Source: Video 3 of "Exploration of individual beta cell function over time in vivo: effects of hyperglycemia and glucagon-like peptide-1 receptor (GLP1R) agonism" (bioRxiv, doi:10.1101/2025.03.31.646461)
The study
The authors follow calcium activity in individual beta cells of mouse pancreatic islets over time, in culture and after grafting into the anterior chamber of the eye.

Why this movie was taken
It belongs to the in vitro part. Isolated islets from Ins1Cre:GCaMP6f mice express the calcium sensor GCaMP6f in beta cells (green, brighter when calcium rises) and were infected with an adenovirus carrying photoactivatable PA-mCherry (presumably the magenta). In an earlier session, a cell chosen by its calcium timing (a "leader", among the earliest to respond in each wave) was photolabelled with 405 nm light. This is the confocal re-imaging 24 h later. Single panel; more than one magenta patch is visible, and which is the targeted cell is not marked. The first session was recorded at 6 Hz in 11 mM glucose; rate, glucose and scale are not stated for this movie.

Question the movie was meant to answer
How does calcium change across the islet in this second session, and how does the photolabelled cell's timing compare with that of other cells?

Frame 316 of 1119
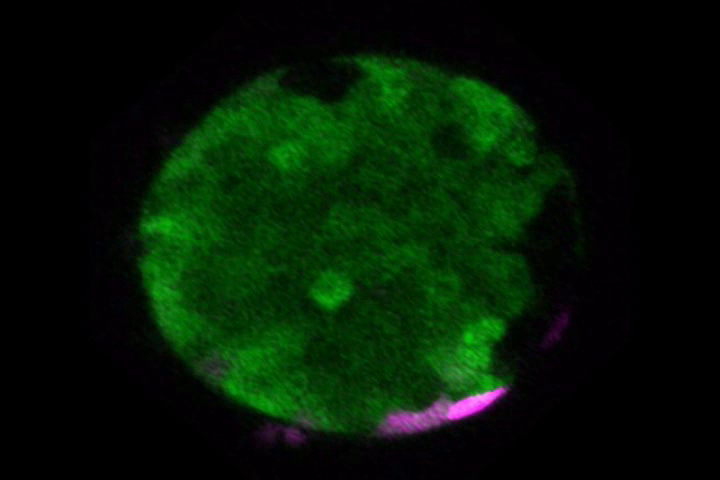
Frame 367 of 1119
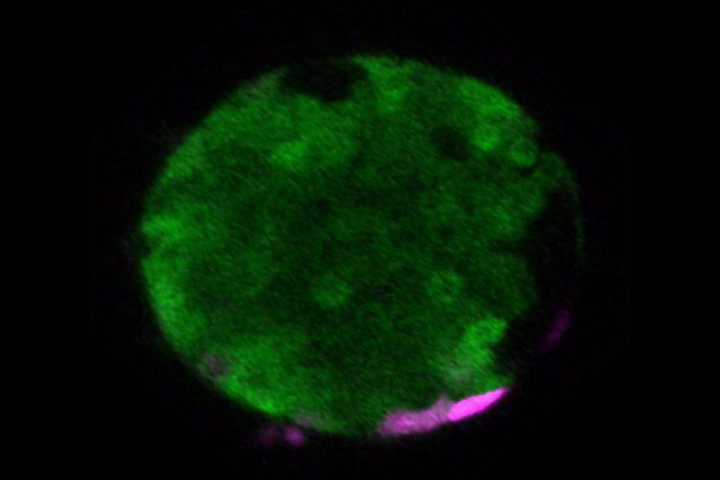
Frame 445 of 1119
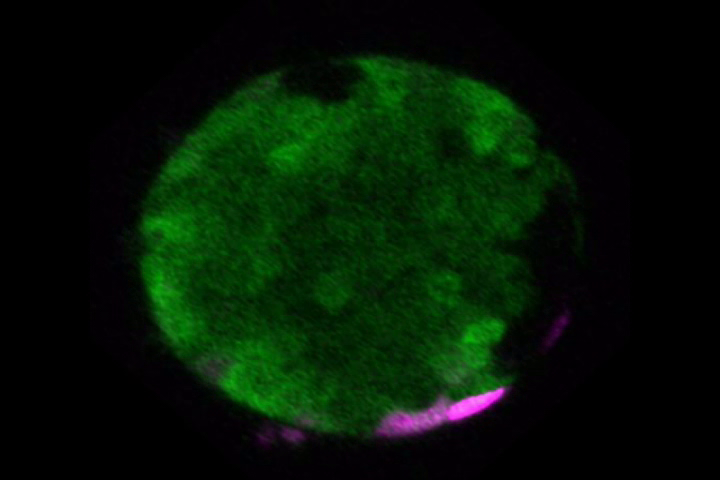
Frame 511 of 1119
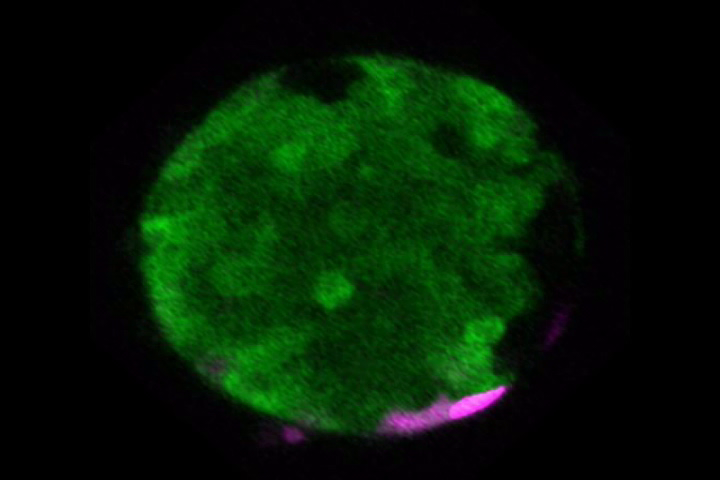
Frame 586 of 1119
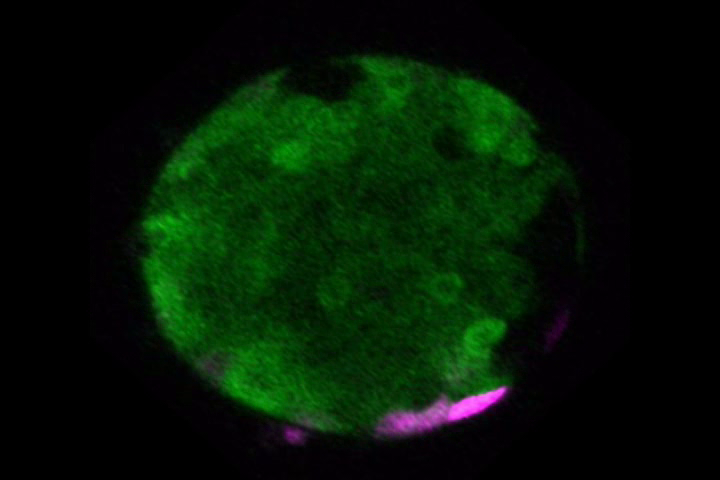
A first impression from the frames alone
One central cell holds calcium after every long rise but not visibly after brief pulses. This cell stands alone, bright and filled rather than ring-like, at frames 316, 511 and 957, and is still raised at 319 and slightly at 961. After brief pulses (for example 32, 192, 712) it is only a faint ring. The delay recurs in one place across about 640 frames, so it looks like a property of the cell. Its dependence on long events suggests a process that needs prolonged entry, such as ER loading followed by release, saturated extrusion, or continued firing through weak electrical coupling. The filled look could also mean that nuclear sensor or calcium equilibrates during long rises, or a different focal level. The mechanism is a guess.

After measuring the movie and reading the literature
One central islet cell re-brightens as waves end
In one cultured mouse islet, one central beta cell showed a second calcium rise as each of the three longest islet-wide events was dying away (3 of 3), and after none of 18 comparably strong brief events.

Islets fire calcium events as coupled tissue, and most work asks which beta cells start them. This finding concerns how events end. No mechanism could be tested here: there is no voltage, ER or drug record, and no other movie reproduces it.

The islet fires many brief events and three long ones, near frames 311, 503 and 949. The paper's SFig 1H shows the same three wide events, at about 3.3, 5.4 and 10.2 minutes, which fits 0.64 s per frame. They are plotted but not discussed.

One central cell behaves differently in all three. It peaks with the islet, drops to 42-61% of that peak, then climbs to 88, 81 and 70% at frames 317, 511 and 957, about 4-5 s after onset, while the islet mean has fallen to about 20%. So the first reader was right about place and timing, but saw a second rise and called it a hold. After 18 brief events of matching strength the cell never does this, so duration matters more than amplitude.

How special is the cell? With windows set only by event onset, none of 697 positions elsewhere has a clear dip and rise in all three events, and a noise model does not reach this cell's score. Yet in a single event up to 40 other positions do, and in a held-out event as many as 37 positions score higher. What marks the cell is recurrence, on three events. Each second peak is also a single kept sample, followed by a tail.

The outer ring rises with the centre, so calcium or sensor seeping into the nucleus is not the main cause; the filled look also appears at strong brief peaks. The cell's width and the magenta landmark are steady, against a focus change. Decay constants do not separate it cleanly: in the third event its surroundings decay more slowly. The core shows a faint shoulder in two events, not in the first.

I favour, at about 40%, late re-excitation of this cell as the rim shuts down. ER release is the main rival. Video 4's candidates are merely late (2 and 1 of 44 waves); video 5's long bursts are multi-peaked in several places; video 1 has no long event.

The nearest opened paper, PMC3855743, already shows that cells of one islet end events at different times and that ER leak prolongs calcium. What remains new is small: a discrete terminal peak, recurring in one cell of one islet, after long events only.

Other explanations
(a) ER calcium loaded in long entry and released near repolarisation in this cell. For: 3 of 3 long, 0 of 18 strong brief events. Against: a passive ER leak gives a tail, not a new peak, so regenerative release is needed; untested. 27%.
(b) Late wave from out-of-plane core cells, A the brightest in-plane member. For: central patch in the maps. Against: A has a sharp outline and rises far more than its annulus. Overlaps with the best reading. 15%.
(c) Slow extrusion or saturated buffering alone. Against: dip then rise; annulus slower than A in event 3. 4%.
(d) Nuclear equilibration. Centre lags the ring modestly (ratio .86 to 1.04, .51 to 1.12, .92 to 1.14), but the ring rises as well. 4%.
(e) Axial movement or focus. Against: steady landmark and unchanged cell width; local axial shift is not fully excluded. 5%.
(f) Chance or video compression: 3 of 3 recurrence and the noise null argue against; only three events exist and A was picked by eye first. 5%.

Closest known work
Nearest: PMC3855743 (opened passages). Same: beta cells in one islet end an event at different times, by routes not predicted by the start, and calcium outlasts voltage because of ER leak. Different, and what is left as new: a discrete second peak recurring in one cell, after 3 of 3 long and 0 of 18 strong brief events.
PMC11952499 (opened passages): same sensor and a related group; ER stores needed for sustained waves. Differs: whole-islet drug responses.
PMC4180459 (opened passages): slow calcium recovery after depolarisation from SERCA loss in isolated db/db beta cells. Differs: no second peak in the passages read.
PMC8021717 (opened passages): fast oscillations on slow ones. Differs: no single late cell in the passages read.
PMC11820133 (opened passages): passages returned did not reach event endings.
PMC6624746 (not opened; title and opening): heterogeneity and delayed activation.

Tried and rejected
Slow decay as the whole story (dip then rise; annulus tau exceeds A's in event 3). Nuclear filling as sole cause. Drift, intensity change, width change and saturation. Amplitude rather than duration (0 of 18 strong brief events). Close groups of brief events such as 237/243/249 and 705/709 did not produce it. Strict uniqueness within single events was rejected: up to 40 of 697 off-A squares show a dip and rise in one event. Matching A to a cell in video 1 was not possible; planes look different. The looser rise-while-islet-falls test flagged many spots in videos 4 and 5 and is non-specific. A long-event count on global signal found 0 in video 1, so session 1 gives no test.

